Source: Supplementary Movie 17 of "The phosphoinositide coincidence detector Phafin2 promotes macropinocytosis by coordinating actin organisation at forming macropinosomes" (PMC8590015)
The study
The authors use live imaging of cultured human cells, mainly hTERT-RPE1 retinal pigment epithelial cells, to study macropinocytosis, the uptake of extracellular fluid into large vesicles (macropinosomes) that form from membrane ruffles. They ask what Phafin2, a protein with PH and FYVE lipid-binding domains, does in it.

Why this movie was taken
It is part of the experiments comparing Phafin2 with the actin cytoskeleton at macropinosomes. Green is Phafin2 (GFP-tagged); red is Filamin A (mCherry-tagged), a protein that crosslinks actin filaments. The cells are most likely RPE1 with Phafin2 present, stimulated with hepatocyte growth factor to increase macropinocytosis; this is the paper's general protocol, not stated for this movie. Single merged panel, a small region at the cell edge; deconvolved fluorescence images from an OMX microscope. One frame every 5 s, clock printed from 0 to 150 s. Scale bar 2 µm.

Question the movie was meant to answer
How are Filamin A and Phafin2 distributed around a newly formed macropinosome, and how do these signals and the vesicle's shape and position change over time?

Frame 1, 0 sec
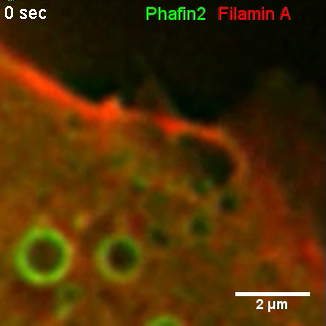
Macropinocytosis begins at the cortex, where actin pushes the plasma membrane into ruffles that fold over and fuse, trapping extracellular fluid. The new vesicle must then shed or pass through the cortical actin mesh to move inward and mature. Filamin A crosslinks actin filaments, so its signal reports crosslinked cortex rather than all actin. Phafin2 reads membrane lipids: its FYVE domain binds PtdIns3P, the lipid of early endosomes, and its PH domain can bind other phosphoinositides. Phafin2 is known to visit new macropinosomes briefly and to return as they acquire PtdIns3P. The movie asks how the two proteins are arranged around one vesicle as it leaves the edge.

At present the cortex is rich in Filamin A, in a dense band along the margin. Just beneath it lies an irregular, fluid-like space about 1.5 µm long, bounded on its outer side by a thinner Filamin A arc and carrying no clear Phafin2 coat. It is probably a ruffle cup or a just-closed macropinosome; one plane cannot show whether it is sealed. Deeper in, two round vesicles, roughly 1.1 and 1.4 µm across, carry continuous Phafin2 rims without matching Filamin A, as expected for older macropinosomes that have cleared the cortex and probably hold PtdIns3P.

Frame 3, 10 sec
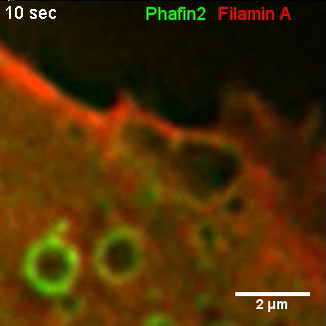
The forming macropinosome is expanding within the cortex and becoming better defined. The main fluid space is now about 1.8 µm across and bulges toward the cell interior, where a thin, faint rim marks its inner wall. A shallower lobe beside it has cleared under the margin, making the whole profile about 3 µm long. The two lobes may be one folded ruffle pocket or neighbouring compartments about to join; a rise of the structure into the focal plane could also explain some of the growth.

Filamin A has weakened over the main lobe but stays dense over the shallow one and extends inward along its flank. The crosslinked cortex is therefore probably being thinned or rearranged locally, though stretching over a growing vesicle would look similar. Phafin2 still forms no distinct coat here, so its strong recruitment has not begun.

The larger older macropinosome now touches a small Phafin2-positive structure, either a docking endosome or a short tubule; fusion is not shown.

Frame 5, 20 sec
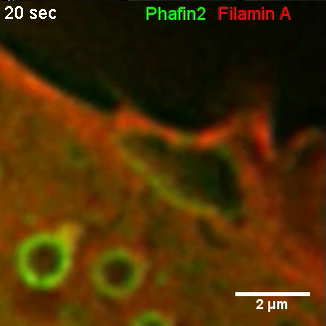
The macropinosome's two lobes now form one continuous fluid space about 4 µm long, and Phafin2 has begun to gather on its membrane. The partition between the lobes lasted until 15 s and is gone at 20 s, so the lobes probably fused or opened into each other, although a fold leaving the focal plane would look the same.

Phafin2 lines mainly the wall facing the cytoplasm, at about 1.4 times the cytoplasmic level, while Filamin A stays concentrated on the outer side beneath the plasma membrane, where it is interrupted by a short gap. The cytoplasmic wall has carried hardly more Filamin A than the cytoplasm since the start, so it has no visible crosslinked coat to shed; Phafin2 is arriving on membrane that is still bare of it, probably because that wall exposes lipids Phafin2 can bind. It is probably the early visit, before PtdIns3P builds up. The flattened, angular profile suggests a slack membrane squeezed by surrounding cortex. Beside it, a Filamin A-rich ruffle arches up and then narrows to a spike, so the edge is still ruffling.

The older macropinosome keeps its Phafin2-positive attachment, now tapered and mixed with Filamin A, which favours a tubule over a passing endosome.

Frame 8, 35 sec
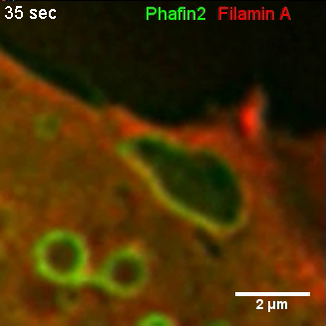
The new macropinosome now carries Phafin2 around nearly its whole outline, which favours a sealed vesicle, although one plane cannot exclude an opening elsewhere. Phafin2 built up gradually on the cytoplasmic wall, where it remains strongest, reaching about twice the cytoplasmic level, while the outline became smoother at a nearly constant 4 µm length. Filamin A follows it there with a delay: little above the cytoplasm at 20 s, it reaches about 1.4 times that level by 35 s. On this wall Phafin2 therefore arrives first, and crosslinked actin is probably starting to assemble on, or close in around, a membrane that already carries it.

On the outer side, the Filamin A gap has filled, and a broader, more diffuse layer now separates vesicle from plasma membrane. The margin flattened outward more than the vesicle's outer wall moved inward, so cortex is probably re-forming behind it. The ruffle spike lengthened by 25 s, then shortened into a dense Filamin A knot, probably as it retracted.

The older macropinosome's attachment condensed into a Phafin2-rich bud by 30 s. A Phafin2-positive bridge now joins it to its neighbour, suggesting tethering or tubule contact; their lumens remain separate.

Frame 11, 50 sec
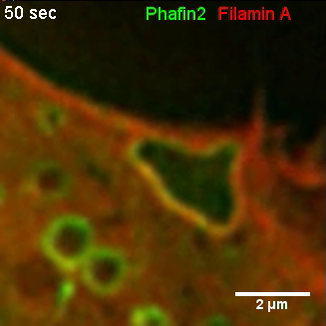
The macropinosome is being deformed by the cortex around it, with Filamin A now closely following much of its Phafin2-bearing membrane. Its rounded profile became triangular as the outer wall and the wall beside the ruffle bent inward, most clearly from 45 s; its long axis shortened from about 4 to 3.4 µm and its lumen lost roughly a tenth of its cross-section. Crosslinked actin probably pushes on the walls or holds the corners while a slack membrane loses fluid; rotation or a focal shift could mimic the shrinkage. On the cytoplasmic wall Filamin A keeps rising, to about 1.6 times the cytoplasmic level, while Phafin2 holds steady at about twice it. The coat is therefore becoming richer in crosslinked actin at a Phafin2 plateau, and Phafin2's early visit is not yet ending.

The ruffle knot dispersed into its base, leaving a thin spike, while the neighbouring margin withdrew by 45 s and then ruffled again.

The bridge between the older macropinosomes was gone by 40 s, yet they abut at 50 s with separate lumens, so that contact was transient. Short Phafin2-positive projections or buds come and go around the larger one, suggesting active tubulation.

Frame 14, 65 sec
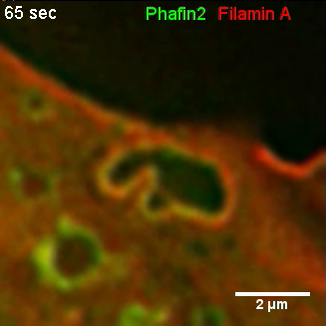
The new macropinosome is bulging into the cytoplasm, probably squeezing through weak points in the actin coat that confines it. By 55 s its far corner has swollen into a lobe behind a constriction, and by 65 s a second bud about 0.7 µm wide has emerged from the cytoplasmic wall. Filamin A marks the constriction and the notch between the lobes. The first lobe gains Filamin A steadily from 55 to 65 s, while the newest bud has less of it but a similar amount of Phafin2. This resembles blebbing, where membrane escapes through a gap and crosslinked actin then forms over it. Meanwhile the outer wall loses its indentation and bows outward. Lumen fluid is therefore probably being redistributed between lobes, yet the combined cross-section still falls by about 14% from 50 s, so some fluid loss or movement out of the plane remains likely.

Deeper in, the two older macropinosomes have fused: they are separate at 55 s, share one kidney-shaped lumen at 60 s and round up by 65 s. The product, about 1.7 µm across, roughly fits their combined volume and keeps Phafin2-rich projections.

The ruffle beside the new vesicle has collapsed, leaving a concave margin lined with Filamin A.

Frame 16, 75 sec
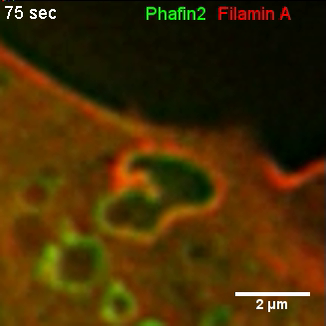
The macropinosome is squeezing itself inward through a gap in its actin coat. The second bud lengthens toward the cell interior by 70 s with a Phafin2-rich spot at its tip, then swells by 75 s into a lobe about 1.6 µm wide, still joined to the main lumen. Meanwhile the first lobe collapses to a short stub packed with Filamin A, and the main body shortens. Fluid has probably been driven from these compartments into the new lobe, supporting the bleb-like reading; fusion with a small vesicle at the tip or a focal shift could also contribute.

The new lobe's leading membrane carries Phafin2 with little Filamin A, while Filamin A is dense around the retracting lobe and the notch. Crosslinked actin may be contracting or pushing there, although collapse alone would concentrate an existing coat.

The fused older macropinosome stays round and keeps its Phafin2-rich projections; the new lobe now lies close to it without visible contact.

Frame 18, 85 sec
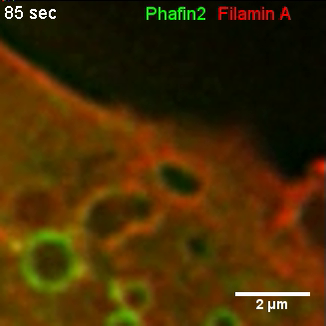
The macropinosome is being divided by a constriction as its outer part empties. By 80 s a narrow neck separates the shrinking outer compartment from an inner lobe about 2.4 µm long; by 85 s the outer remnant is only about 1.3 µm and Filamin A-containing cytoplasm lies between them. Actin may have pinched off the remnant, or a neck may persist outside this plane. The inner lobe does not grow to match: the combined lumen cross-section drops by about a quarter between 75 and 80 s and further by 85 s, so part of the fluid has probably moved out of the plane, or been lost. The inner lobe also extends a faint new process along the older macropinosome's flank, past a notch lined with Filamin A, so squeezing and bulging appear to repeat.

Filamin A now follows the walls of the inner lobe about as strongly as Phafin2 does. The dense Filamin A around the collapsed lobe becomes a knot by 80 s, then disperses, probably as that actin is dismantled. Phafin2 on the inner lobe fades while it brightens on the older macropinosome, which argues against bleaching and fits the end of its early visit, though the inner lobe is also losing sharpness.

The older macropinosome shifts about 0.8 µm away from the new lobe, and its projections largely disappear, leaving a smooth rim.

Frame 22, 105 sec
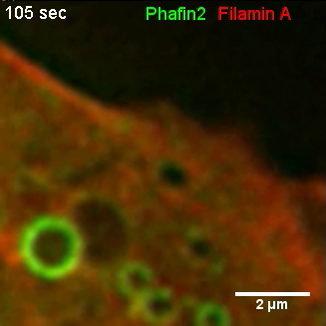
The new macropinosome has slipped past its last Filamin A-marked constriction and now sits as a bare, rounded vesicle in the cytoplasm. Its faint inner process swells by 90 s into a second lobe, joined to the first at a waist with a dense Filamin A spot. By 95 s the spot is gone and the lobes share one lumen, which rounds up to about 1.4 by 1.8 µm. Loss of this crosslinked actin probably released the waist and let membrane tension round the vesicle.

The membrane now carries almost no Phafin2 or Filamin A, as expected between Phafin2's early visit and its later return with PtdIns3P. The outer remnant shrinks to about 0.8 µm and loses its Filamin A rim, perhaps by losing fluid or by leaving focus.

The older macropinosome briefly projects again at 90–95 s, then becomes smooth with a brighter Phafin2 rim, probably from rising PtdIns3P or better focus. The two vesicles now abut, but their lumens remain separate.

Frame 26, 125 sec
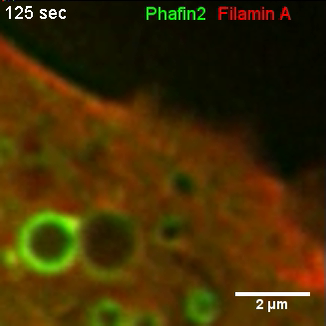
The freed macropinosome is settling into a relaxed sphere and is probably starting its second Phafin2 phase. It remains oval until 115 s, then rounds up by 120 s to about 1.5 µm across, without a Filamin A coat. This fits a membrane no longer moulded by crosslinked actin. A faint Phafin2 rim builds up gradually, from about 1.2 times the cytoplasmic level at 105–110 s to about 1.5 times at 125 s, first on the sides away from the margin and toward it, and weakest opposite the older vesicle. That probably marks the first PtdIns3P on this membrane, made in other cells by the kinase Vps34 on early endosomes; the vesicle also looks sharper at 125 s, so better focus may add to the last step.

The older macropinosome keeps its strong Phafin2 coat at a steady level and, at 125 s, extends a Phafin2-rich point toward the new vesicle, with some Filamin A signal overlapping. This is probably a tubule or tether at their contact; their lumens remain separate.

The outer remnant shrinks further, to about 0.6 µm, without gaining a clear coat. At the margin, small ruffles continue to form, so the cortex remains active.

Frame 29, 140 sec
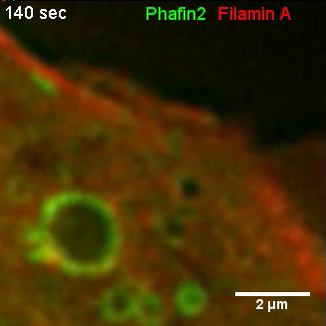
The freed macropinosome has fused with the older, Phafin2-coated one, entering the endosomal pathway. Their lumens stay separate through 130 s, share one angular outline at 135 s and round up by 140 s to about 2.1 µm across. This roughly fits their combined volume, so overlap in depth is unlikely.

Just before fusion, at 130 s, the new macropinosome's own Phafin2 rim had strengthened further, to about 1.7 times the cytoplasmic level, against about 3.4 times on the older vesicle. Phafin2 now surrounds the product, including its outward side, at about 2.3 times that level. An intermediate coat is what pooling the two membranes would give, as if lipids and Phafin2 from both had spread over one surface. The new macropinosome had therefore probably begun its second phase, and fusion then supplied most of the strong coat.

Two spheres have more membrane than one of the same total volume. The surplus probably feeds the Phafin2-rich corners at 135 s and the branched projections at 140 s, where overlapping Filamin A suggests local actin helps shape tubules; in these cells Phafin2-dependent recycling tubules grow from actin-rich patches on macropinosomes (PMC8325962).

At the margin, thin ruffles arch out by 135 s and fold back by 140 s beside a fluid-like slit, perhaps starting another pocket.

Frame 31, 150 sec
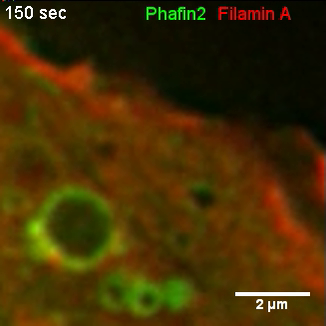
The fused macropinosome is now relaxing and sorting its membrane. A pointed corner at 145 s rounds off by 150 s, leaving a sphere about 2 µm across. Its spread-out projections gather into a Phafin2-rich cap on the inward side, with a smaller one opposite, while the rim elsewhere dims. Surplus membrane from fusion is probably being drawn into tubules, though a focal shift could add to the dimming. A Filamin A spot stays at the cap's base, so crosslinked actin may help shape tubules there, even though the vesicle has no continuous Filamin A coat.

Nearby, a third small Phafin2-positive vesicle joins two others by 145 s and stays against them, probably tethered; fusion is not shown. The outer remnant drifts slightly and gains no lasting coat.

The slit I suggested might start a pocket closes, and its ruffle collapses into a Filamin A-dense knob. Farther along the margin, another Filamin A-edged ruffle now encloses a dim space, possibly a new cup.

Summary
Macropinosomes form when actin-driven ruffles trap fluid, and must then cross the crosslinked cortex to reach the endosomal system. Here a fluid space beneath the Filamin A-rich margin grew from 0 s and became one compartment about 4 µm long by 20 s. Phafin2 gathered from about 20 s and surrounded nearly the whole outline by 35 s. Filamin A then built up on the Phafin2-bearing cytoplasmic wall (35–50 s) while Phafin2 held steady; the vesicle became angular (45–50 s) and pushed successive lobes inward through Filamin A-marked constrictions (55–95 s). Actin probably squeezed the vesicle and helped pinch it, leaving a small outer remnant. By 105 s the inner part was rounded, almost bare of both proteins, and beside an older Phafin2-coated macropinosome. A faint Phafin2 rim returned from about 115 s. The two fused at about 135 s, giving a rounded, Phafin2-positive vesicle whose coat gathered into caps by 150 s. Older vesicles had already fused with each other at about 60 s, and the margin kept ruffling throughout.

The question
The movie answers this partly: clearly for the sequence, less so for mechanism. Phafin2 first lines the new macropinosome's cytoplasmic wall (20 s), then nearly its whole membrane (35 s), while Filamin A is densest toward the cortex. On the cytoplasmic wall Filamin A follows Phafin2, rising from little above the cytoplasm at 20 s to about 1.6 times it at 50 s. At 75 s it is dense around the collapsing lobe and notch, whereas the leading lobe carries Phafin2 with little Filamin A. Both are nearly gone at 105 s, when the vesicle is round and deeper. Phafin2 returns weakly before fusion (115–130 s) and strongly with it (135–140 s). Forces, PtdIns3P and sealing were not measured, part of the vesicle probably left the plane at 80–95 s, and one plane cannot prove that Phafin2 removes actin.

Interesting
First, the macropinosome advanced by repeated lobes rather than as a rigid sphere (55–95 s), leaving a remnant. Local gaps in the actin coat may let pressure drive membrane through, as in blebs. The shape sequence is clear, the cause uncertain; the paper's F-actin movie (Supplementary Movie 16) shows similarly crumpled young macropinosomes. Fast volumetric imaging with F-actin and myosin II markers, plus acute myosin or Arp2/3 inhibition, would test it.

Second, the new macropinosome had only begun to regain Phafin2 when it fused with a vesicle coated about twice as strongly, and the product was intermediate. Fusion may therefore hasten maturation by sharing PtdIns3P. I am fairly confident of fusion, less so of lipid transfer. A PtdIns3P marker, photoactivated Phafin2 and acute Vps34 inhibition would distinguish transfer from new synthesis.

Third, Phafin2-rich caps and projections, some with a Filamin A spot, appeared after fusion (140–150 s). Actin may help draw surplus membrane into recycling tubules. In RPE1 cells Phafin2 recruits the motor adaptor JIP4 to tubulating subdomains that contain F-actin and retromer (PMC8325962), which fits; here it is tentative, since small docked vesicles could look alike. Imaging JIP4 or retromer, with correlative electron microscopy and Filamin A depletion, would test it.

